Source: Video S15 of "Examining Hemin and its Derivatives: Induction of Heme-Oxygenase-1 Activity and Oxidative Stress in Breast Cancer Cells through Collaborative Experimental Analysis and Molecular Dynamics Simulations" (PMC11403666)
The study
The authors treat MDA-MB-231 triple-negative breast cancer cells with hemin, a hemin-tyrosine conjugate (H-Tyros) or a hemin-styrene conjugate (H-Styr), and test migration, heme oxygenase-1, apoptosis markers, mitochondrial function and intracellular reactive oxygen species (ROS).

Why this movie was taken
It is one of a set comparing intracellular ROS in untreated cells and cells given each compound at 2, 4 or 8 µM. From the file order this is 8 µM H-Tyros; the text numbers the videos inconsistently, so an H-Styr condition cannot be fully excluded. Cells were loaded with DCF-DA (25 µM, 45 min), washed, then treated in medium free of serum and phenol red. Green is DCF fluorescence, which reports intracellular ROS, overlaid on a greyscale image of the cells. Single panel, IncuCyte S3 live-cell imaging, one image per hour, printed clock 0 to 24 h. Field 0.75 x 0.75 mm; scale bar 400 µm.

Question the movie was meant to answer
Does the green ROS signal in the treated cells change over 24 h, and if so when and where?

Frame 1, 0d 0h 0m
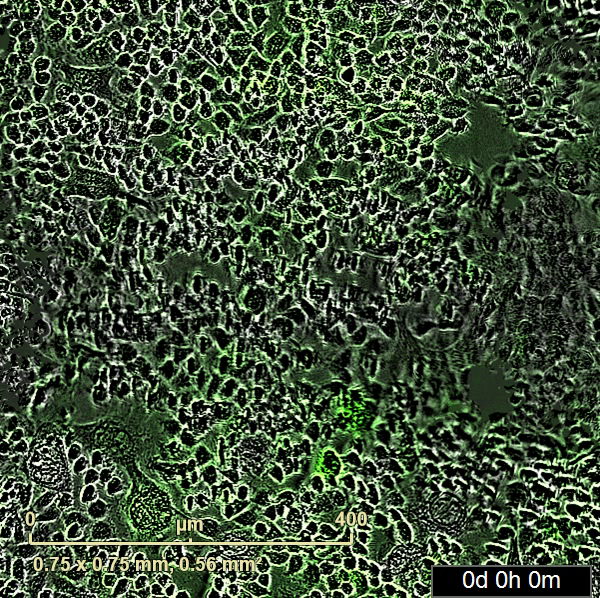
These MDA-MB-231 breast cancer cells form a crowded, nearly confluent sheet whose redox balance is about to be challenged by a hemin conjugate, probably 8 µM H-Tyros. Such cells normally make superoxide and peroxide, largely in mitochondria and through oxidases, and clear them with glutathione, peroxiredoxins and catalase. Hemin can upset this balance through its redox-active iron, but it also induces heme oxygenase-1, which breaks heme into biliverdin, carbon monoxide and iron, so the net effect could go either way. Esterases in the cells cleave the loaded probe, and oxidants convert it to fluorescent DCF, but retention is imperfect: hepatocytes lost about half their DCF within 20 minutes (PMC8147027). Because heme and iron can themselves catalyse the oxidation, DCF reports general oxidation rather than one ROS species.

At time zero most cells carry only weak DCF signal. DCF is an accumulating product, so this mainly says that little has formed or been retained yet, not that oxidant production is low. Similar faint haze over the cell-free gaps shows that part of it is background. Two small patches in the lower centre are much brighter, so a few cells are already more oxidised or simply hold more probe. Most cells are compact, about 20 µm across, among a few granular bodies near 50 µm, possibly giant cells or clumps. Toward one side outlines blur, probably from layering or poor focus, making local ROS harder to judge there.

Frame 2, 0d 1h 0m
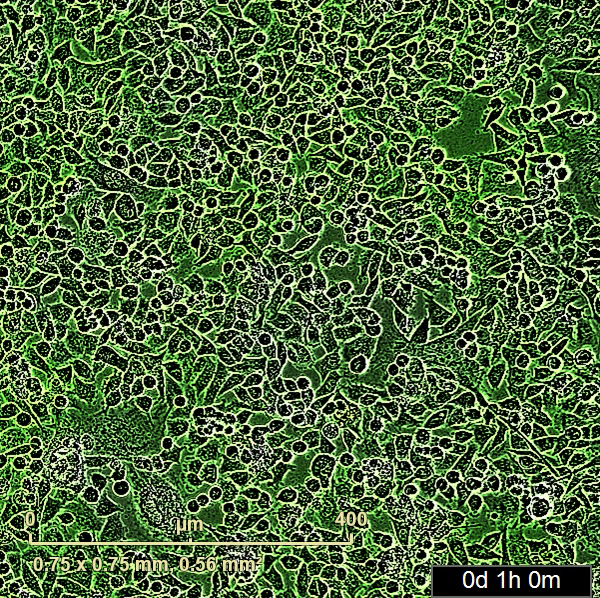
Within the first hour, probe oxidation rises across the whole sheet: DCF signal roughly doubles (about 2.3-fold on average) and increases in every region, including areas that were already in focus. HO-1 protein typically takes hours to build up, so it is unlikely to drive a change this early. Direct chemistry, such as heme iron reacting with peroxide, could contribute, but a jump of similar size occurs in four of five companion wells of this set, including two that file order suggests are controls, and a smaller one in the fifth, with H-Styr. Most of it is therefore probably ordinary conversion of freshly loaded probe, warming and improved focus rather than an effect of this compound. The cell-free gaps brighten as much as the cells, so some signal is leaked DCF, probe oxidised in the medium or raised background. The two initial bright patches lose signal while their surroundings gain it, so those cells lost DCF, moved or detached and were not lasting foci of oxidation.

Many cells now appear spindle-shaped or polygonal, and they occupy the lower gap and part of the upper one. They are probably re-spreading after the wash, although sharper focus exaggerates the change. Scattered rounded cells remain, without unusually strong DCF. The earlier blur was mainly poor focus rather than layering.

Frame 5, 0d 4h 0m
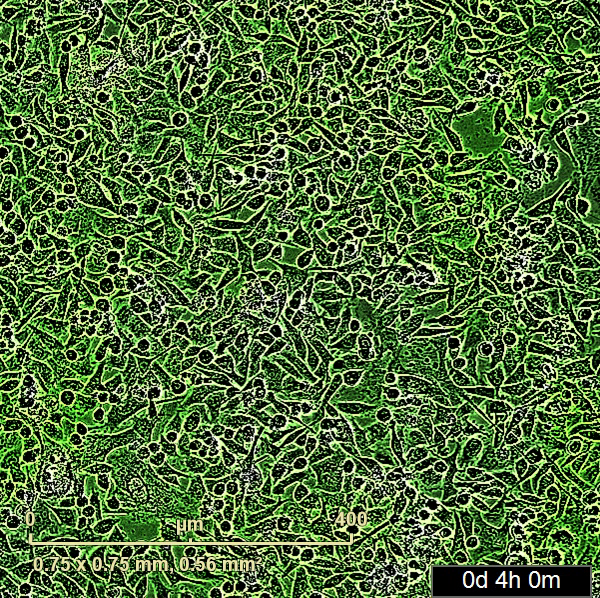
Over these three hours the cells spread and migrate while DCF keeps accumulating, but far more slowly than in the first hour: signal rises by about 15% on average, in nearly every part of the sheet. DCF is strongest toward both lateral margins of the field, especially lower down, while the centre stays dimmer. The steep phase therefore ended within the first hour, as expected if early probe conversion or heme chemistry slowed, or if antioxidant defences now largely balance oxidant production. DCF is not readily reduced back but can leave cells, so a slow rise is the balance of new oxidation and loss, not a direct reading of ROS. The broad, graded pattern could partly reflect uneven illumination or background, since cell-free gaps still glow.

More cells become elongated spindles, fewer are round, and neighbours fill most central gaps, although part of the upper gap persists. This continues with outlines sharp throughout, so the earlier re-spreading was real. Working adhesion and actin-driven protrusion argue against widespread acute toxicity, and the remaining round cells show no consistently stronger DCF.

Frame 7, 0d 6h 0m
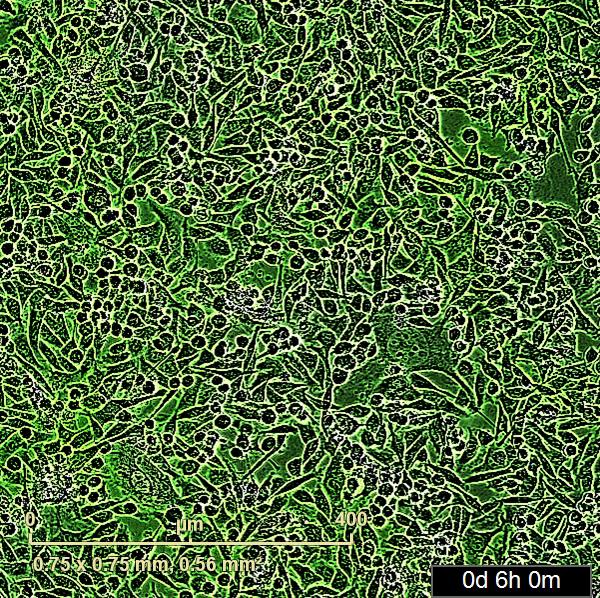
The sheet is now loosening while net DCF signal slips on one side. Cells draw into tighter groups and leave wider gaps in the upper right and lower centre, reversing some of the earlier gap filling. More cells look rounded, often in clusters. Some may be entering mitosis, but weakened adhesion or early stress is also possible, and nothing here shows that they die. Many neighbours remain long spindles and keep changing position, so the cytoskeleton still works and toxicity is not general.

DCF weakens toward the right margin, mostly in the second hour, while the left side stays comparatively strong. A fixed illumination gradient therefore cannot fully explain the earlier two-sided pattern. The right-hand gaps dim too, so shifting background probably contributes. DCF leakage or bleaching could outpace new oxidation, so this fade does not prove that ROS fell or that HO-1 is protecting the cells. Rounded cells still show no consistent DCF increase.

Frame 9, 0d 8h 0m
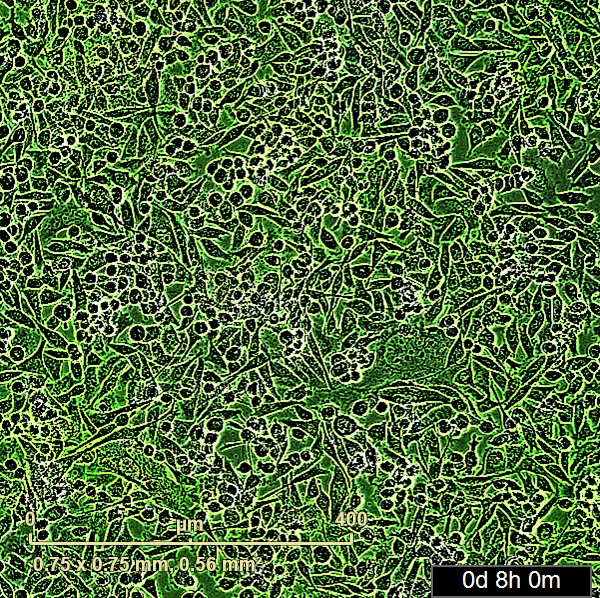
The sheet is reorganising rather than collapsing: cells that lose spread contacts gather into grape-like clusters, while neighbours stay elongated and crawl into space. Clusters of rounded cells persist or enlarge left of centre and in the upper centre. Mitotic rounding usually lasts about an hour and is scattered, so it explains some cells but probably not whole clusters. Weaker substrate adhesion, crowding or sublethal stress fits better, without evidence of death.

Spindle cells partly close the upper-right gap. In the lower centre, one very flat cell, possibly a polyploid giant cell, extends its thin margin across bare substrate. It shows that adhesion and protrusion still work there, and that cell's thin body made part of this area look emptier earlier.

DCF fades toward the upper left, mainly in the second hour, stays relatively strong in the lower left, and recovers along the lower right, where it rises by about a third. The earlier right-sided fade was therefore not a lasting fall in oxidation; renewed oxidation, arriving cells or shifting background could each explain the return. The sheet average barely moves, so there is no new general surge, and the clusters lack a distinct DCF rise, so rounding is not visibly tied to a local oxidative burst.

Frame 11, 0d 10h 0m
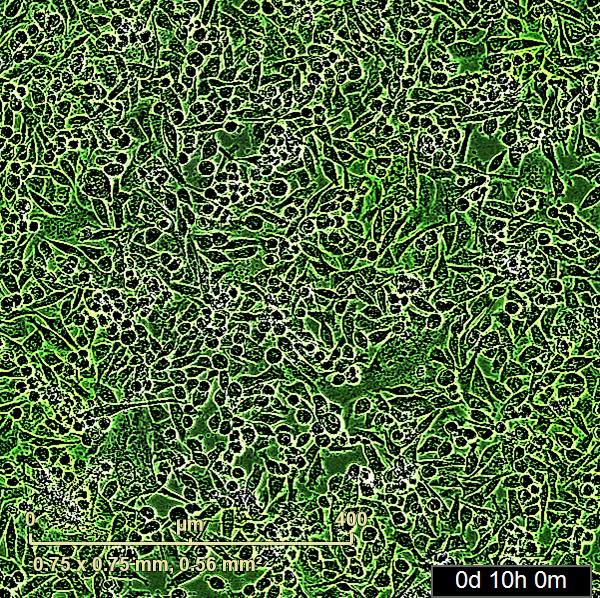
The rounded clusters are partly loosening, so weakened adhesion is at least partly reversible. Left of centre, the large cluster still holds at nine hours, then shrinks by ten as spindle and polygonal cells occupy its margins and the small gap within it. The cluster beside the flat giant cell shrinks too. Some rounded cells probably re-spread or crawled away, though hourly images cannot follow each one and a few could have detached. This weakens progressive toxicity as the explanation for rounding. New gaps open in the lower centre while others close, so the sheet is still turning over its contacts.

DCF first strengthens at the lower right, where spindle and polygonal cells become the brightest in the field at nine hours, then drops there by about a quarter within the next hour. The lower left also peaks and fades, and the left-centre dims. Modest patches appear right of centre and near the upper right as the sheet average dips slightly. A rise and fall this quick suggests a transient local oxidation or probe and cells moving through, rather than a lasting oxidised zone. HO-1 could have accumulated by now, but the fading cannot show that it is protecting them.

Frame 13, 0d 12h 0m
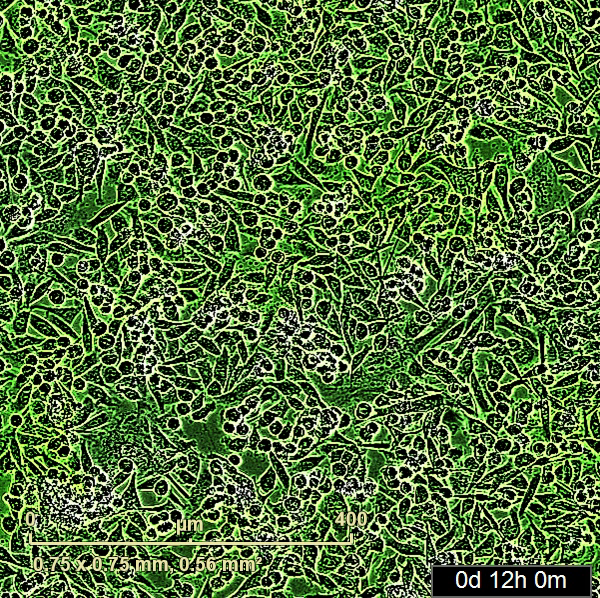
The sheet keeps trading contacts, with no shared move toward rounding or recovery. In the upper centre, the tight group of rounded cells loosens mostly within the first hour, and neighbours fill most of the nearby gap by twelve hours. Many of these cells stay round, so they have dispersed more than re-spread. Meanwhile rounded cells gather more tightly beside the flat giant cell and around the lower-central gap, which stays open. Such turnover fits shifting adhesion in crowded, motile cells; sublethal stress may contribute, but nothing here shows death.

DCF recovers across most of the sheet, by about a tenth on average, and most clearly in a band from the upper centre to right of centre, where it gains about a fifth, mainly in the first hour. This band covers round and elongated cells alike. The lower-left margin also strengthens in the second hour. The earlier fade was therefore not a lasting decline. Renewed oxidation could explain the return, but so could more cells or changing background, and the size of the rise is far below that of the first hour. The new clusters are not distinctly brighter, so rounding still does not track local ROS, and any accumulated HO-1 has not produced a clear, sustained fall in signal.

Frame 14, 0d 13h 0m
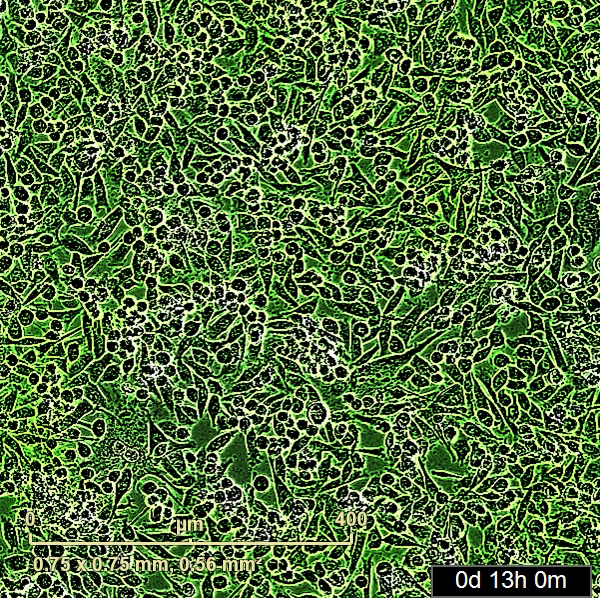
The cells keep exchanging contacts without moving as a whole toward either rounding or spreading. In the left-centre, rounded cells gather into tighter groups where spindle and polygonal cells were more mixed at twelve hours. Around the lower-central gap, the ring of rounded cells loosens and more polygonal neighbours appear. Small openings there lengthen or widen, and a new one appears right of centre, while elongated cells narrow the older gap on the upper left. Local crawling and pulling in a crowded sheet probably explains this, with reversible loss of adhesion. Such opposite outcomes in nearby areas fit poorly with advancing, general toxicity, and no cell visibly dies.

DCF eases through the band from the upper centre to right of centre, giving back most of its recent gain but staying slightly above its ten-hour level. The lower-left margin is now the strongest area, among spindle and rounded cells alike, so any locally higher oxidation or probe retention is not specific to rounding. An hour's fade cannot separate antioxidant defence from probe loss.

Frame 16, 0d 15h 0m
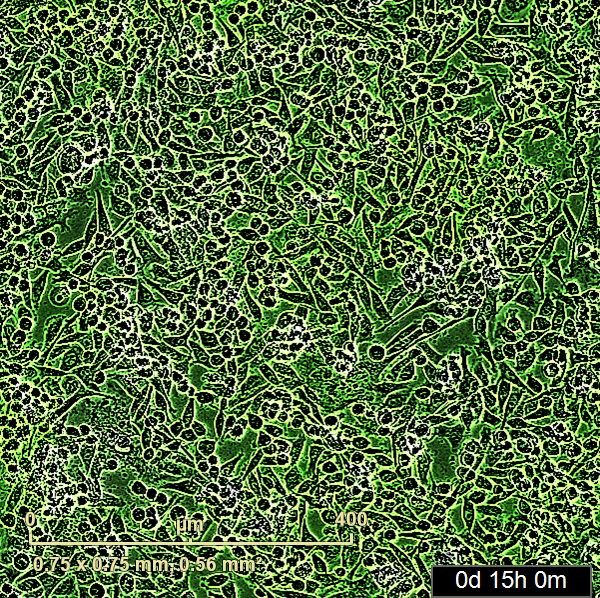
The sheet now opens more gaps than it closes, yet the cells around them stay elongated, so this looks like contractile, migrating cells pulling apart rather than general detachment. On the left, neighbours separate within the first hour and the spaces widen by fifteen hours. Right of centre, long, nearly parallel spindle cells border a gap that widens mostly in the second hour. Meanwhile cells narrow much of the lower-central opening. A broad, granular cell area becomes clearer below the centre, probably a very flat cell like the one seen earlier. Rounded clusters persist, especially left and right of centre, without visible death.

DCF stays strong at the lower left for an hour, then falls there by about a third or more, leaving only a narrow strong margin. In the upper-central to right-central band it rises a little at fourteen hours and eases again, but still holds modestly above its ten-hour level. So one local gain collapses while another persists at low amplitude, and the sheet average slips slightly; antioxidant defence, probe loss, cell movement or changing background could each explain the fading.

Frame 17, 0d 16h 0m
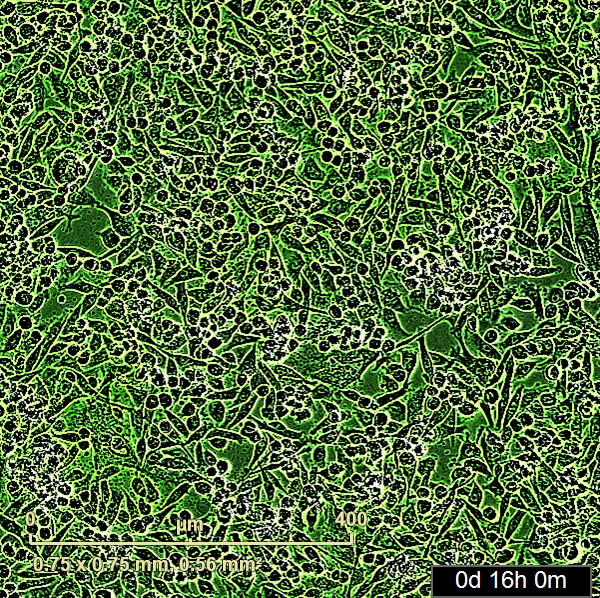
The cells are pulling into denser groups, and the curved margins they leave suggest contractile tension. On the left, the widening gap takes on a smooth, concave edge, as expected where stretched neighbours hold on at a few anchor points. Right of centre, most of the parallel spindle cells shift away, leaving a long, thin process across the bare substrate, while the rounded cluster above becomes larger and more compact. Elongated cells still border it, so cell-cell contacts probably win over substrate adhesion only locally, without visible death.

DCF rises by nearly a tenth across the sheet in this hour, most on the left. It strengthens most in a patch at the lower left, over broad, flat, granular cells, while the narrow strong margin beside it fades. The dense rounded cluster next to this patch does not brighten similarly, again separating rounding from oxidation. Flat cells may be locally more oxidised or retain more probe, but a shift in background is also possible, and one hour cannot show that this lasts. Right of centre, the signal barely changes. The gain is no larger than the sheet's earlier hour-to-hour swings warrant caution about, and far below the first-hour rise.

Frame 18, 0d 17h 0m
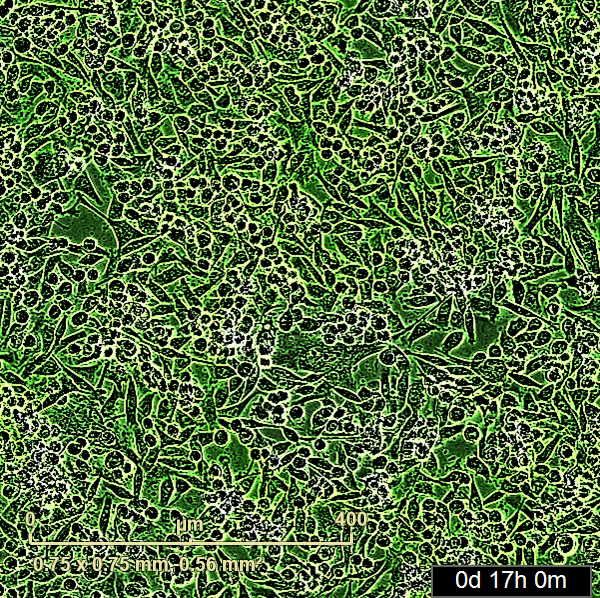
The cells are re-spreading at some edges while pulling apart elsewhere, so adhesion and contractility remain active together. On the left, spindle and rounded cells fill the smaller of two neighbouring gaps. The larger one stays open, now bordered on one side by a broad, flat cell whose smooth, arc-shaped edge fits a contractile margin held between anchor points. Right of centre, spindle cells fan out from beneath the rounded cluster into the gap, where the long, thin process is no longer evident. The cluster therefore still contains or adjoins motile cells, which weakens irreversible rounding as an explanation. Small gaps open in the upper centre and centre, without visible death.

The lower-left DCF patch fades within the hour as spindle cells crowd the area, so it was not a lasting focus of oxidation over the flat cells. Cell replacement, probe loss or shifting background could explain that fade as well as antioxidant defence. The sheet still shows no general ROS surge.

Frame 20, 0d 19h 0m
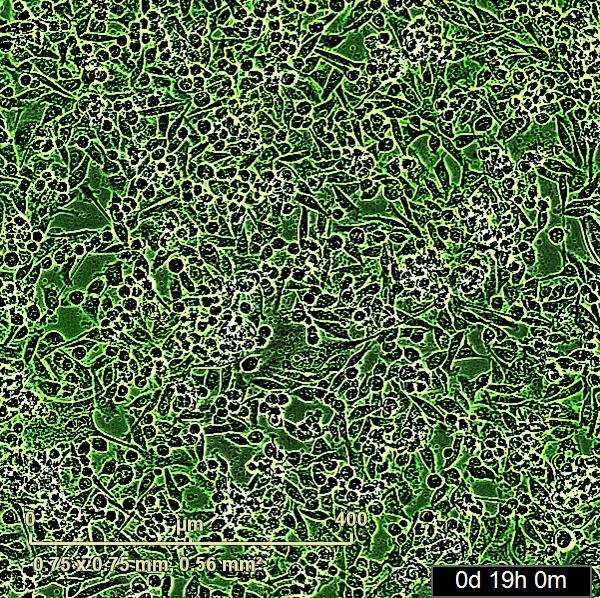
The cells are pulling apart into denser groups, and new gaps appear faster than neighbours can fill them, so contraction and cell-cell adhesion probably now outweigh spreading locally. On the left, rounded cells bunch into a bridge while a second opening forms below it in the first hour. By nineteen hours elongated cells stretch across that bridge and the upper gap shrinks, but the lower opening extends. Gaps also widen near the right margin and in the lower centre. Right of centre, the fanned spindle cells disperse as neighbours fill much of their gap, and the rounded cluster resolves into two compact clumps. This mixture fits continuing motility with altered adhesion; sublethal stress remains possible, without visible death.

DCF falls by about a quarter in the upper centre, mostly in the first hour, ending most of the raised band that had persisted there since eleven hours. In the second hour it strengthens on the left, where polygonal cells gather inside a curved border, and in a small patch upper right of centre. The opening beside the left-hand cells also glows more than the gap above, so background contributes. Compact clumps again show no distinct rise, and there is still no late ROS surge.

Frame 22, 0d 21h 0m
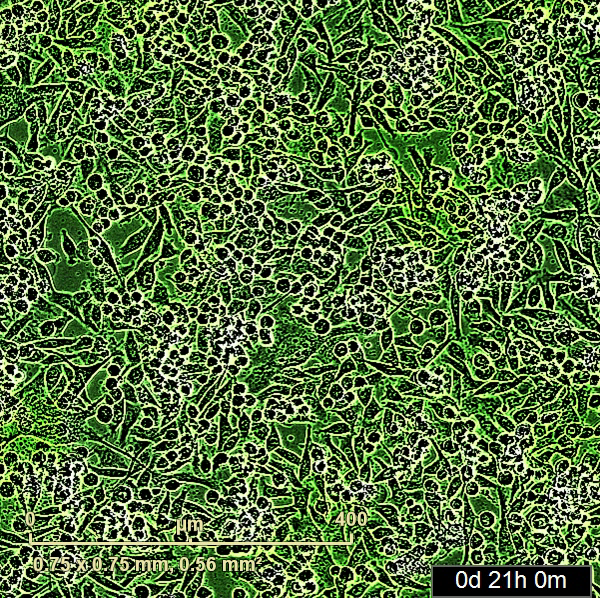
The cells refill several openings while some neighbours round up and bunch, so the late pulling apart is not one-way. Elongated cells close most of the lower-central gaps within an hour and crawl into the right-hand gap. On the left, they also cover most of the lower opening; the bridge has gone, leaving a lone spindle cell on bare substrate in the persisting upper gap. In the second hour, rounded cells gather left of centre and around the centre, and the right-hand clumps stay compact. Adhesion is still locally variable, possibly with sublethal stress, without visible death.

DCF strengthens over the broad, granular cells at the lower left in both hours, by nearly half in all, and the smaller patch over spindle cells upper right of centre broadens. The lower-left rise returns where it faded at seventeen hours, so that focus may recur through local oxidation or probe retention. Rounded clumps show no similar rise, though their dark bodies could mask signal. These patches do not amount to a sheet-wide ROS surge.

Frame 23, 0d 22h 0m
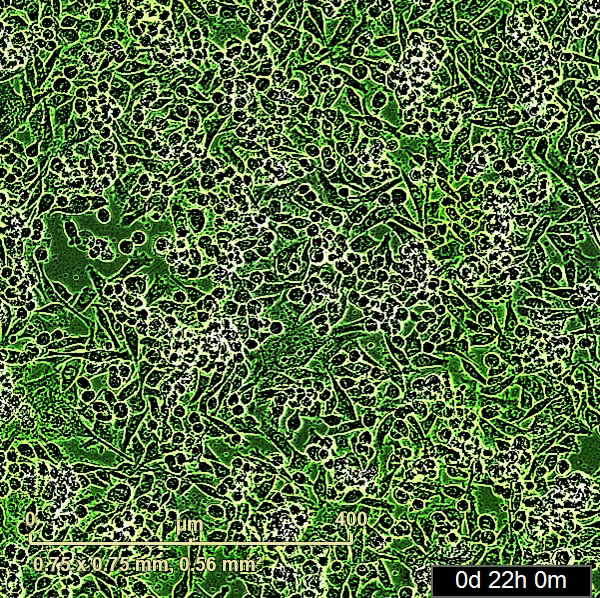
The cells that had partitioned the left-hand openings lose their hold within this hour, so two neighbouring gaps merge into one large space. The long spindle cells that crossed or bordered the divide no longer span it. The probable cause is contractile tension outpulling weak end anchors, letting the cells recoil or crawl away. The lone spindle cell stays almost in place, while a small rounded clump and a few single round cells lie stranded on bare substrate. They may be poorly attached or stressed, but none visibly dies. Elsewhere, cells fill much of the upper-right gap as new openings appear at the lower left and right margin, so local migration continues.

DCF eases over the broad, granular cells at the lower left, mainly at their outer margin, but these cells remain brighter than the sheet average. The patch upper right of centre persists over spindle and polygonal cells, and a new one brightens below it toward the lower right, possibly reflecting local oxidation or probe retention. The merged gap and its stranded cells show no DCF burst, so this detachment is not visibly tied to rising ROS.

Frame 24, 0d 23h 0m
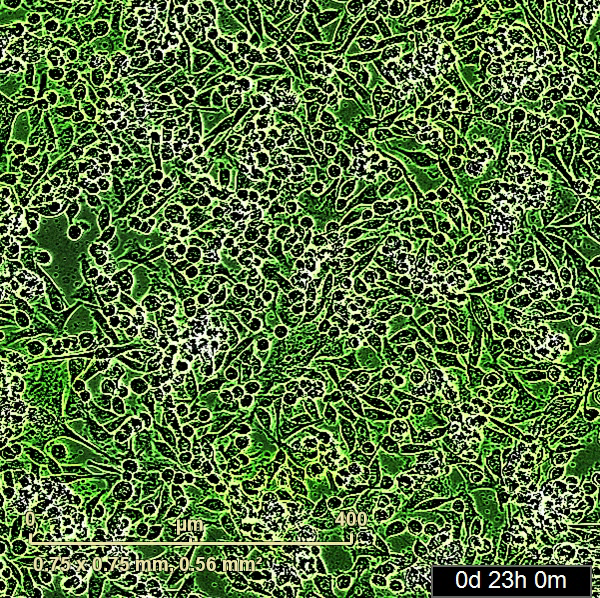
The cells re-bridge the space that had just opened on the left, so the lost hold there was reversible within an hour. Rounded and elongated cells now form a chain across it, leaving two smaller gaps. Some may be the stranded cells, which would mean they still adhere and move, but hourly images cannot confirm this. The dense cluster left of centre shrinks as more separate round and spindle cells surround it. In the lower centre, cells fill the long gap, and thin processes converge beside a smaller opening, probably pulling on shared contacts. New gaps open in the upper right of centre and at the right margin, without visible death.

DCF strengthens again over the broad, granular cells at the lower left, so their signal has waxed and waned rather than simply ended. A new patch appears over mixed spindle and rounded cells beside the lower-central opening, rising by about a third, while the one upper right of centre fades and the one toward the lower right largely holds. Local oxidation, uneven probe retention or cells arriving could explain these changes. The sheet average edges up by about 5%, to roughly a quarter above its one-hour level, a slow drift rather than a ROS surge.

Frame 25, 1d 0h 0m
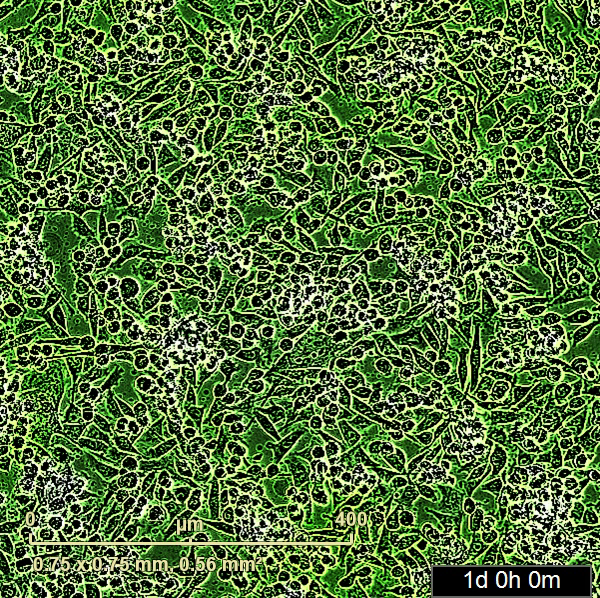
The cells end the day still trading contacts: motile neighbours fill the gap upper right of centre, while the dense clusters left of centre and near the centre pull into tighter clumps. A small opening appears just below the left one, as if its cells drew inward. The left chain widens into mixed round and spindle cells, so that re-bridging holds. In the lower centre the converging processes are gone, and two spindle cells now meet beside the opening. Adhesion and contractility therefore still work at 24 h, without visible death.

DCF falls beside the lower-central opening, over the granular lower-left cells and toward the lower right, so those patches again prove short-lived, while it rises modestly across the upper part of the sheet; the tightened clumps show no matching rise. The sheet average holds about a quarter above its one-hour level. Over 24 h, the main rise came in the first hour, a slower gain followed to 4 h, and shifting local patches rode on a slight late drift without a surge. Because companion wells show the first-hour jump too, including those likely to be controls, it cannot be credited to the compound; the smaller later drift might be, but leakage and background could also produce it.

